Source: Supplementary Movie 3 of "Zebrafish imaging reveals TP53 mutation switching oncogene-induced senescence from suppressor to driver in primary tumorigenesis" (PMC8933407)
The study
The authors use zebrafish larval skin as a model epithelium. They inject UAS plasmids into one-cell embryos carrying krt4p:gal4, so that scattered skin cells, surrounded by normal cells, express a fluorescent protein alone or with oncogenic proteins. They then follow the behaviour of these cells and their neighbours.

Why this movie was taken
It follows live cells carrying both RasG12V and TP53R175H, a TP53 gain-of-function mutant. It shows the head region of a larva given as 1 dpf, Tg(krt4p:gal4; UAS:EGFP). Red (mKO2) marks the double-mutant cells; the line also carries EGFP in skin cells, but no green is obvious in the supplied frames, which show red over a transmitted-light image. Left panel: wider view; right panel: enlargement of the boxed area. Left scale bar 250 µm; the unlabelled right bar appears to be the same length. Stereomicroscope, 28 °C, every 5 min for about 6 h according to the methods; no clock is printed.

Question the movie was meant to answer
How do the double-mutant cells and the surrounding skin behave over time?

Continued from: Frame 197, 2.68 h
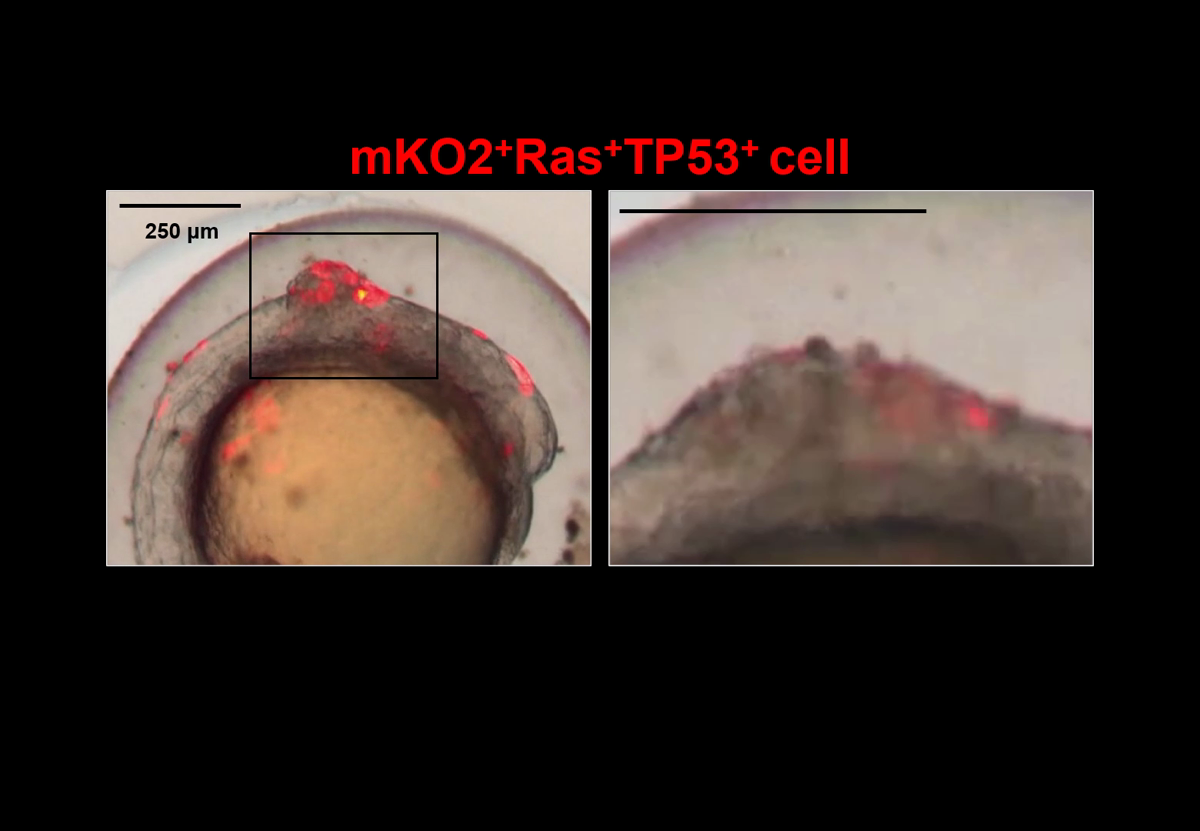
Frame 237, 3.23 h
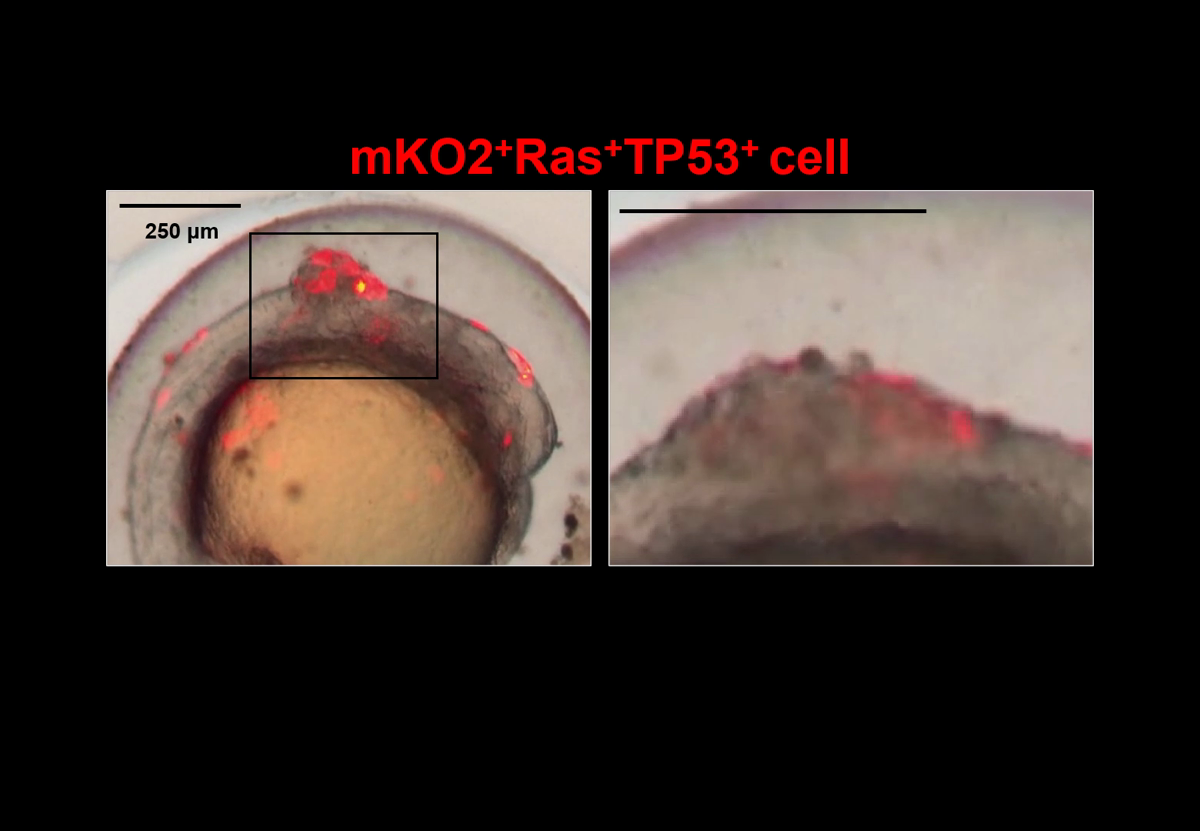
The double-mutant cells at the crest hold the steep, rounded dome they have reached, with their lobes still joined to the skin. Up to 3.00 h the outer edge draws in by perhaps 5 µm and looks slightly undercut, but the dome gains no convincing height above the adjoining skin: crest, flanks and yolk move outward together as the embryo drifts or grows. Rounded cells that grip the sheet weakly, or neighbours squeezing the base, could hold this shape, which would fit a stalled collective extrusion; rotation or refocusing could also contribute to the small inward shift. No division or new release is visible.

The group farther along gains bright specks from about 2.9 h, probably local saturation through mKO2 accumulation or rounding. The ball-shaped marked cell on the opposite flank remains attached.

After 3.00 h the wide view stops changing, so its stillness says nothing about the cells. The enlarged view starts to move at about 3.15 h and shows the low, broad mound with its weakly marked cells, so it is replaying the episode from the beginning.

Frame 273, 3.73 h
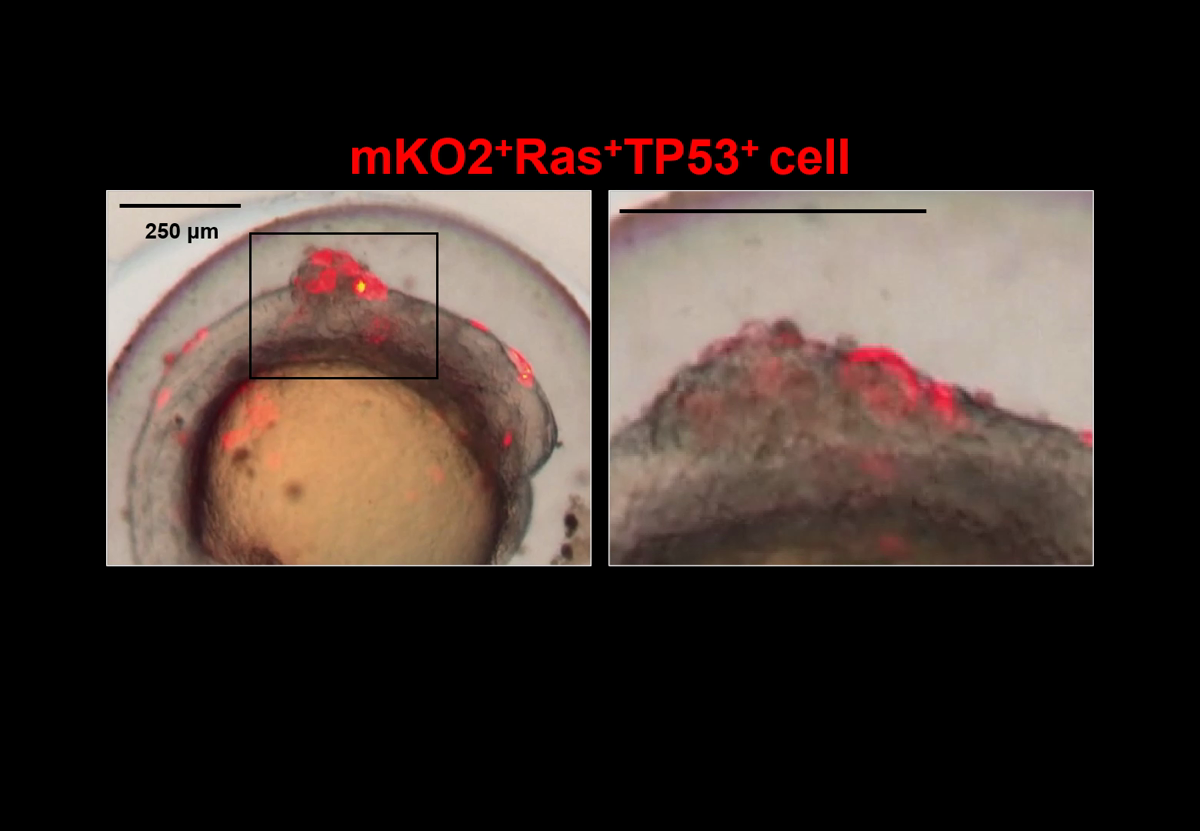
The double-mutant cells appear here in closer detail at an earlier stage, not in a later response. The wide view is frozen at its domed endpoint while the enlarged view advances from a low mound, replaying the same episode, so labelled hours cannot be read as continuous biological time.

In this closer sequence, mKO2 strengthens in the main group, which resolves into a bright arc over a rounded, dimmer interior with a compact patch beside it. Its cells bulge from the sheet but stay attached. At the crest, a clear-centred, mKO2-rimmed profile becomes distinct beside a persistent dark body with mKO2 at its base. This strengthens the case that some protruding bodies are mutant, though the dark one could be a dying neighbour perched on marked skin. A small, faintly marked body also becomes distinct just downslope of the main group, probably the one whose release was seen at 1.84 h.

The mound already begins to narrow, from roughly 205 to 190-195 µm at half its height, while the area of its profile stays about the same, so cells are being rearranged rather than obviously added. No release is visible. Embryo drift and sharpening focus explain much of the apparent rise.

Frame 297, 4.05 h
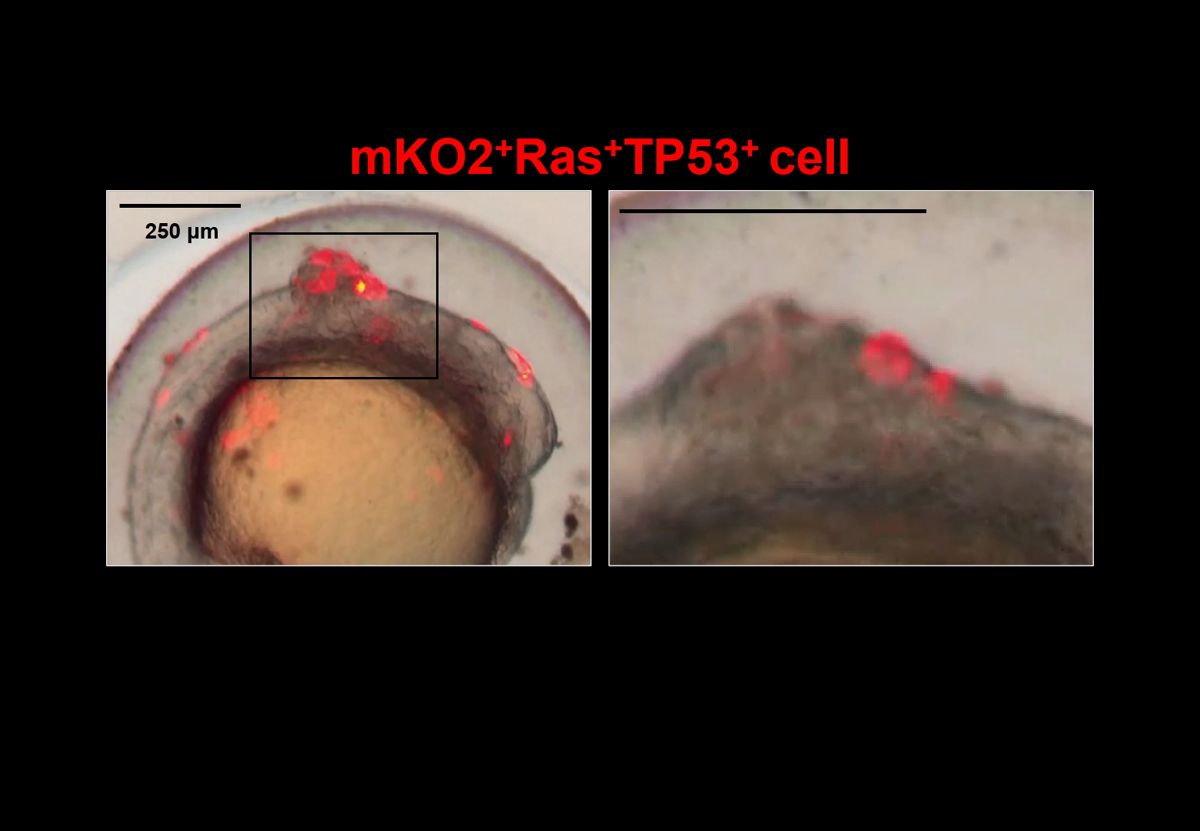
The main double-mutant group changes appearance without leaving the skin. In the replayed close view, its bright arc closes into an oval rim by about 3.95 h, still roughly 60 µm long, then looks like a compact patch of about 40 µm at 4.05 h. Cells contracting their cortex or being squeezed by neighbours, steps that precede extrusion in other epithelia, could do this. But the narrowing comes only as mKO2 dims at 4.00 and 4.05 h, when weak signal at the crest and below the group fades too and the surface softens. Lost dim edges can therefore produce much of it, and embryo rotation could foreshorten the group, so rounding up is possible but not shown.

The adjacent patch and the small body downslope stay attached, and no release or division is visible. The dark crest body blurs but remains traceable, so it has not been shed.

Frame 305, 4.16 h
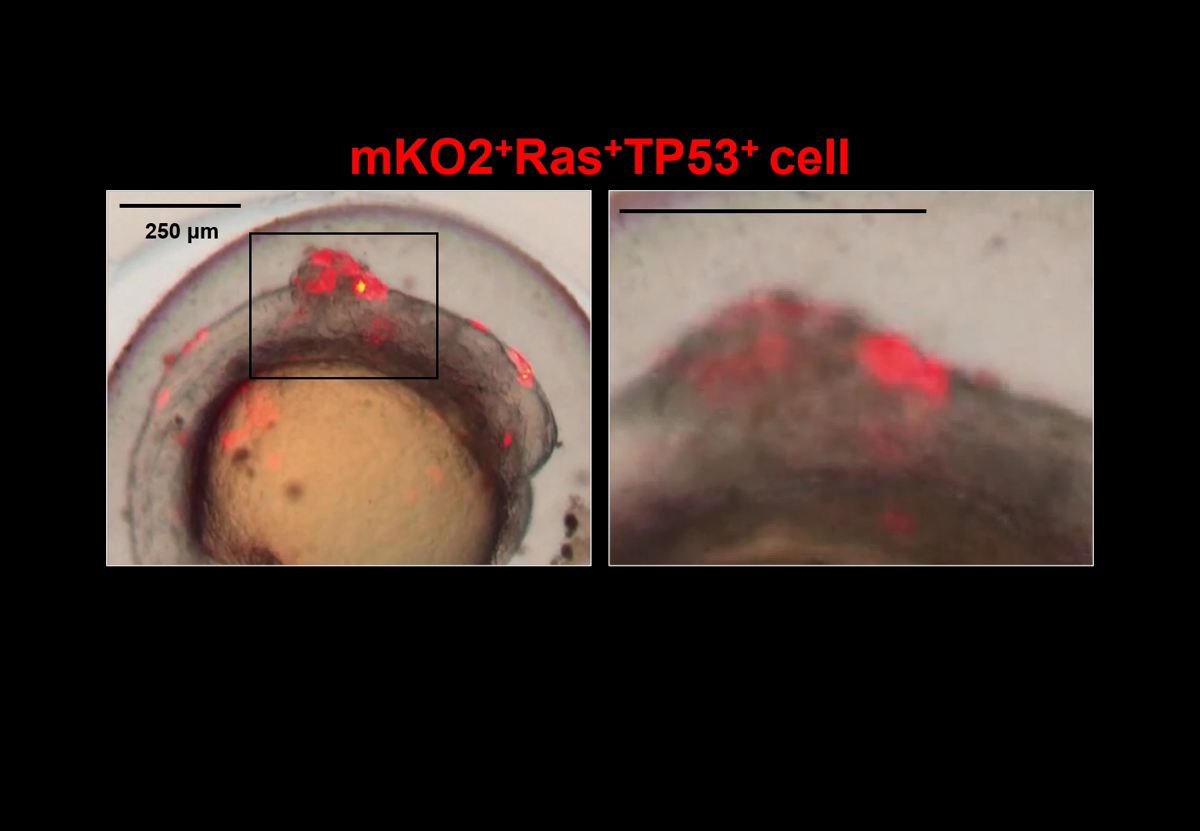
The double-mutant cells stay in the skin and show no convincing new behaviour in this replayed close view. Between 4.05 and 4.10 h, mKO2 jumps together in the main group, the crest, the skin below the group and a spot near the yolk margin. Such a synchronous return of the weak signals points to a gain or threshold change, not growth or new expression.

The main group then appears to fuse with the patch just downslope, but their combined span stays near 75-80 µm. The gap fills without the cells drawing together, as brighter signal and softening focus would produce, so neither migration nor fusion is needed.

The main group regains some width in the same step, as expected if its dim edges had dropped below threshold at 4.05 h. The small downslope body stays attached, and no release is visible, so these cells are still being tolerated at this stage.

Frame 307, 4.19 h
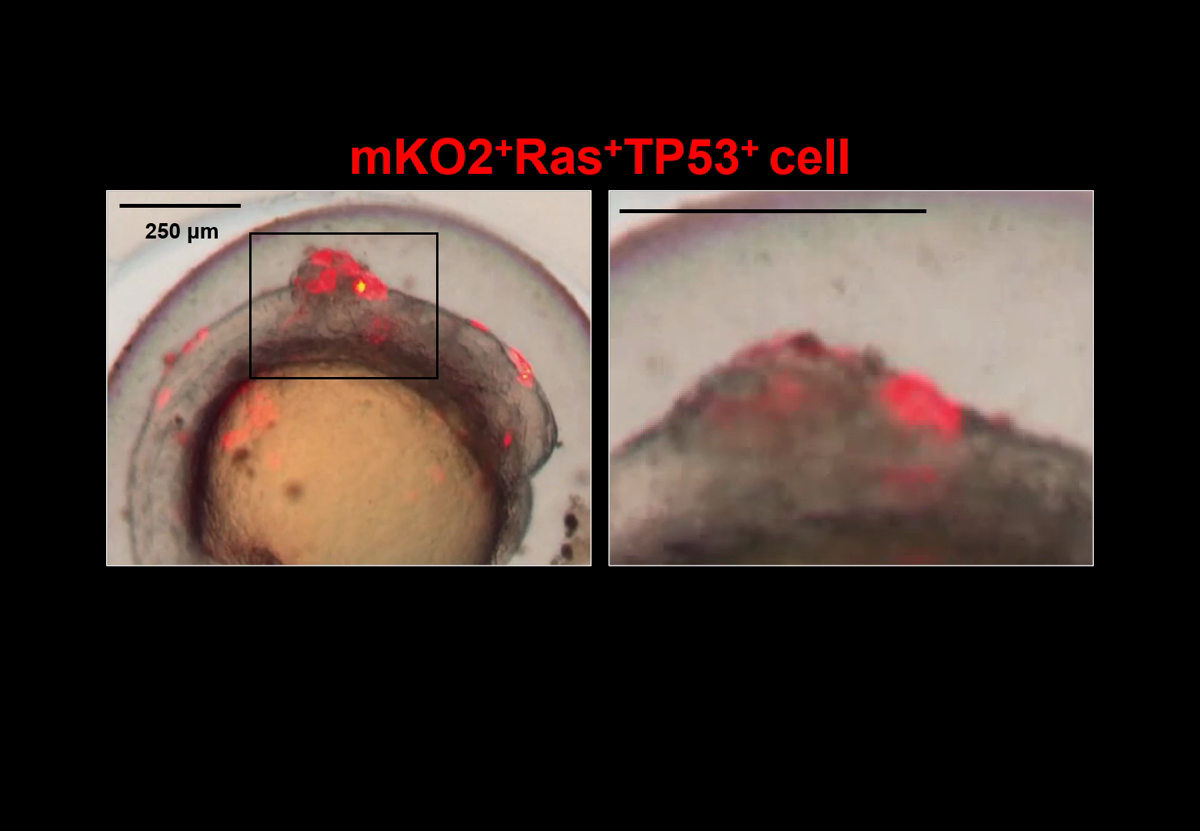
The double-mutant cells remain in the skin, and this short step of the replay, which probably repeats the repositioning noted at 1.19 h, shows no new response from them. The main group, crest and small downslope body move together, so the cells have not migrated.

The sharper surface shows how the cells sit at the crest. The dark rounded body is still attached, with mKO2 hugging its base and side, so it may be a dying mutant cell or an unmarked one lifted on mutant neighbours. Below it, an oval, grey-centred profile roughly 40 µm wide is bordered by mKO2, perhaps an unmarked cell among mutant ones or a weakly labelled bulging cell. Knobbly bodies with little mKO2 also stand between crest and main group, so the disturbance may include normal neighbours.

The main group stays solid despite the better focus, so blur alone does not explain the filled gap noted at 4.16 h; strong signal or real cell contact could. The outline looks continuous, and no release is visible.

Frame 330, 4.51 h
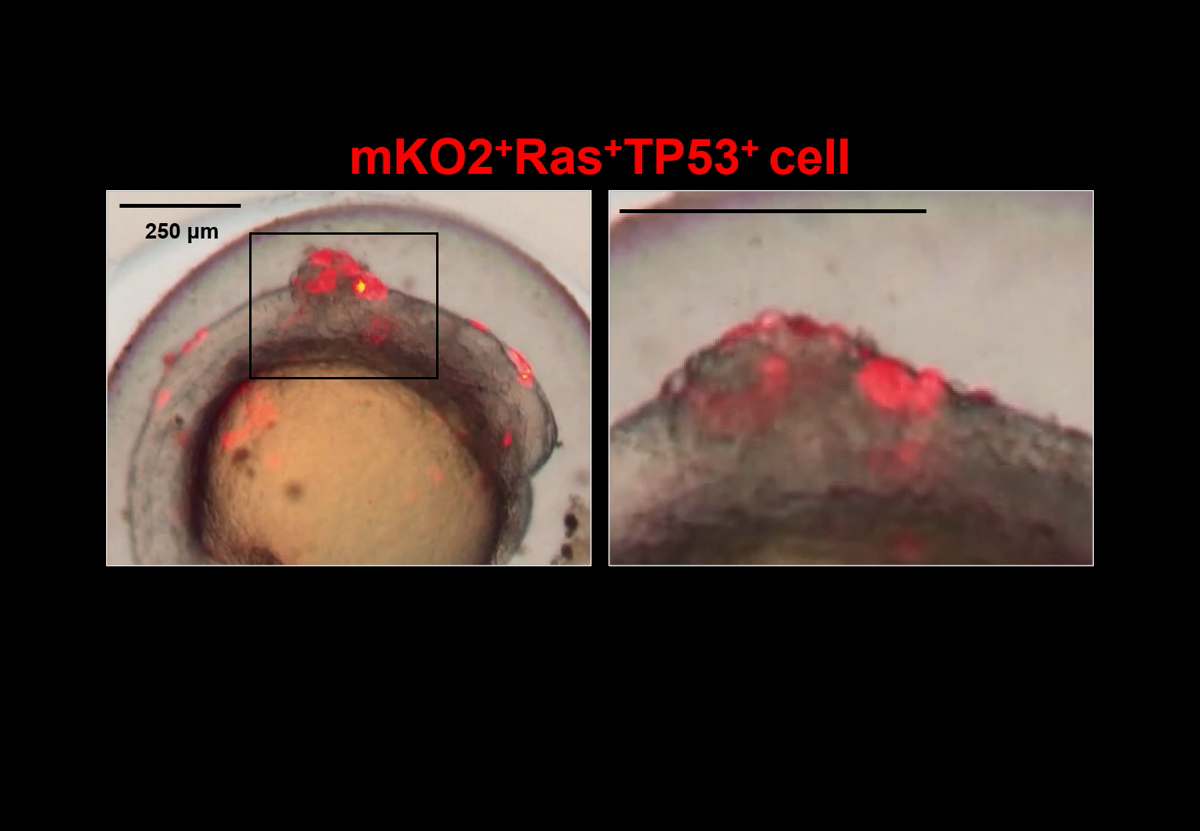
The main double-mutant group resolves into two rounded bodies that stay in the skin. From about 4.36 h a cleft deepens between a larger oval, roughly 45 µm across, and a smaller lobe of about 25 µm, which bulges above the skin outline by 4.51 h. Their combined span barely changes, so they have not moved apart. The smaller lobe could be rounding up as neighbours squeeze its base, but surface texture sharpens over the same frames and may account for much of the separation. Division is unlikely, since two patches were present before the gap filled. Their reappearance weakens the idea of lasting fusion at 4.16-4.19 h.

Just downslope, the small body condenses to a sharp, dark, mKO2-tinted profile still on the sheet. If this is the body later shed, its tint strengthens the case for mutant origin.

At the crest, mKO2-rimmed profiles become clearer around the dark material, suggesting more of this mound is mutant. Embryo drift explains its upward shift; no release is visible.

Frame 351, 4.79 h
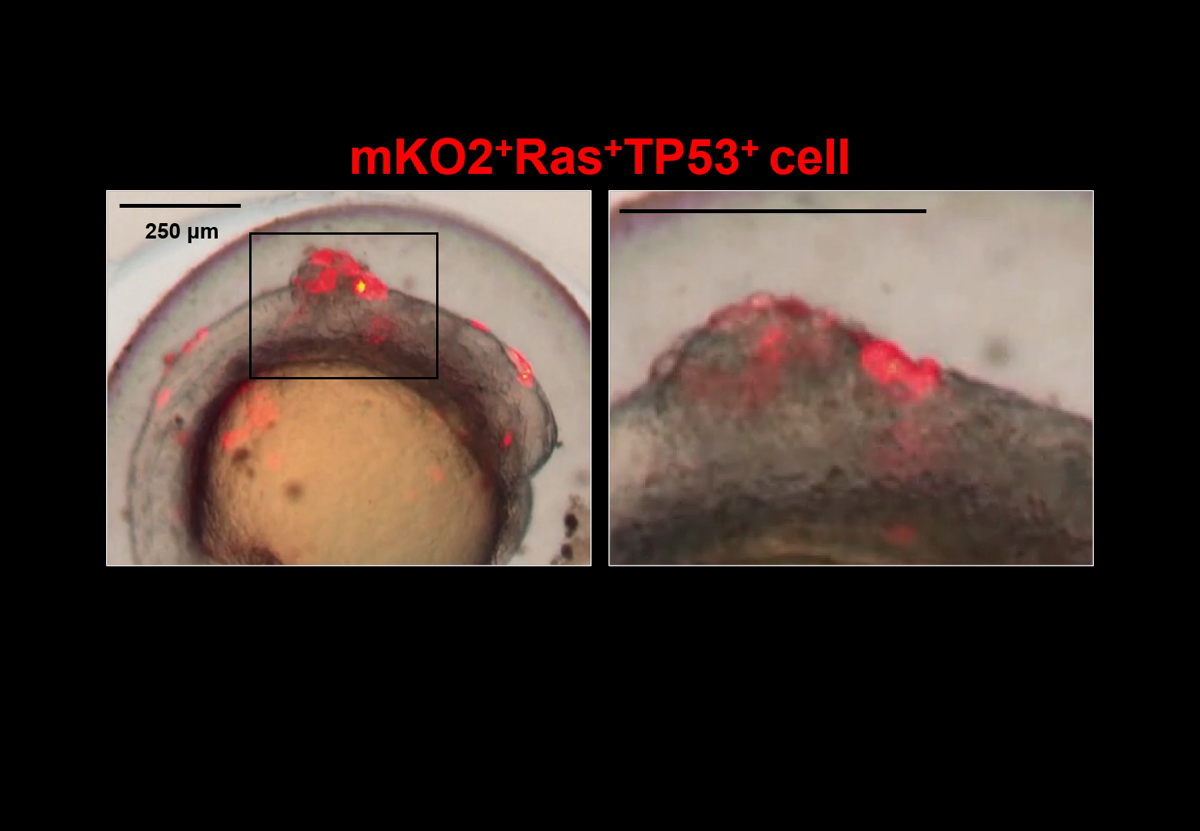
The skin sheds the small body just downslope of the main double-mutant group, in a closer view of the release seen at 1.84 h rather than a second event. The body rises onto the surface by about 4.55 h, stays perched there, and by 4.75 h floats free roughly 35 µm above the skin; the last detachment takes only an image or two. Slow lifting then abrupt detachment fits extrusion, perhaps with neighbours squeezing its base and sealing the site: the outline beneath shows no gap.

The body stays mKO2-tinted until just before release, so it is probably mutant. Its grey look afterwards may come from defocus, though reporter loss is possible; in the study's RasG12V-only movie, a marked body leaving the skin also looks dull and greyish beside brighter attached cells.

The main group remains in the skin, still lobed, as do the rounded crest profiles, so removal is selective or incomplete. A bright speck in the larger lobe from about 4.70 h probably marks local mKO2 saturation, perhaps from accumulation or rounding.

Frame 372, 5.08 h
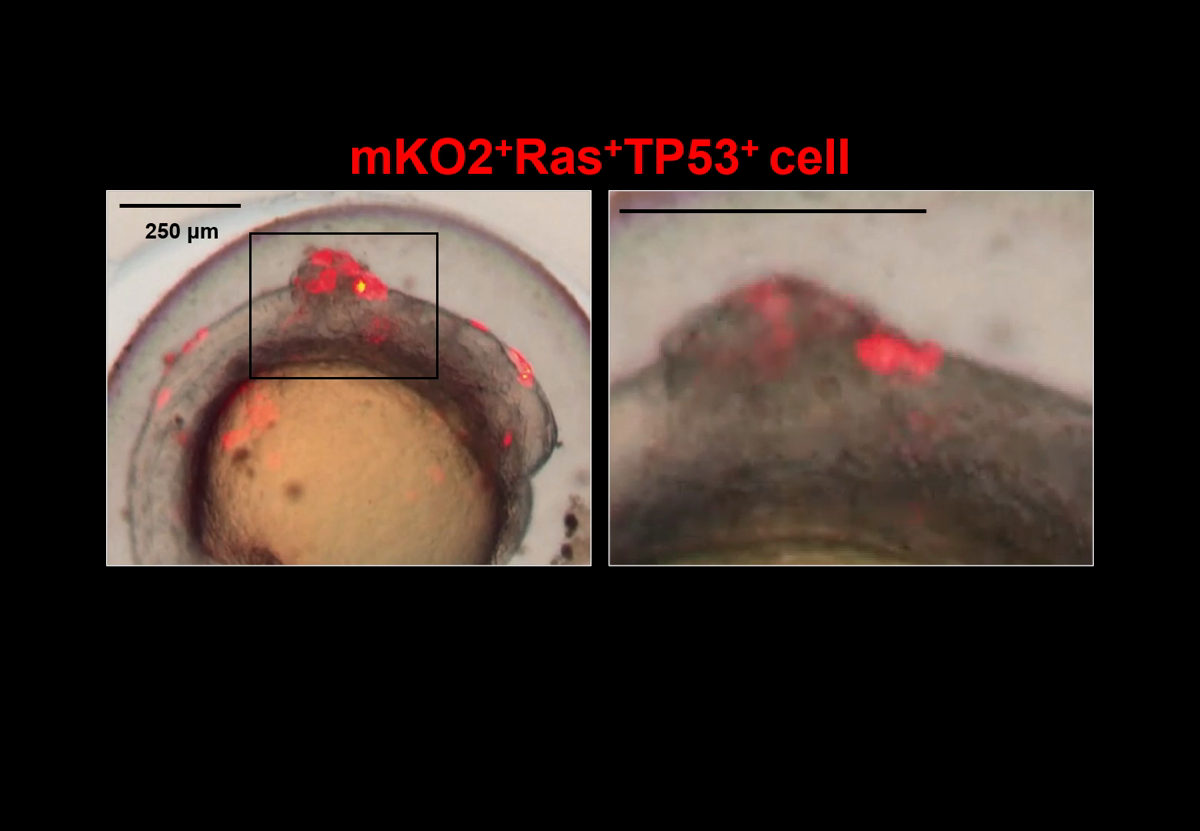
The double-mutant cells persist in the skin after the release, and the main group stays attached as two touching lobes. Its bright speck grows until about 5.00 h, vanishes at 5.03 h, returns at 5.05 h and is gone again at 5.08 h, each time with mKO2 at the crest, below the group and near the yolk. This replays the flicker seen at 2.04-2.08 h, a gain or threshold change, so the speck reflects strong mKO2 near saturation rather than EGFP, and no cell has died or left.

The dim steps thin the group from roughly 45 to 30 µm deep while its length along the skin stays near 70 µm. Lost dim edges can therefore mimic contraction.

The mound does not gain height above the adjoining skin. Its width at half height is now about 180 µm, less than the 200 µm or so at the start of this replay, with its profile area little changed, so it continues to reshape slowly rather than grow. The shed body fades into blur above an apparently continuous outline, and no second release is visible.

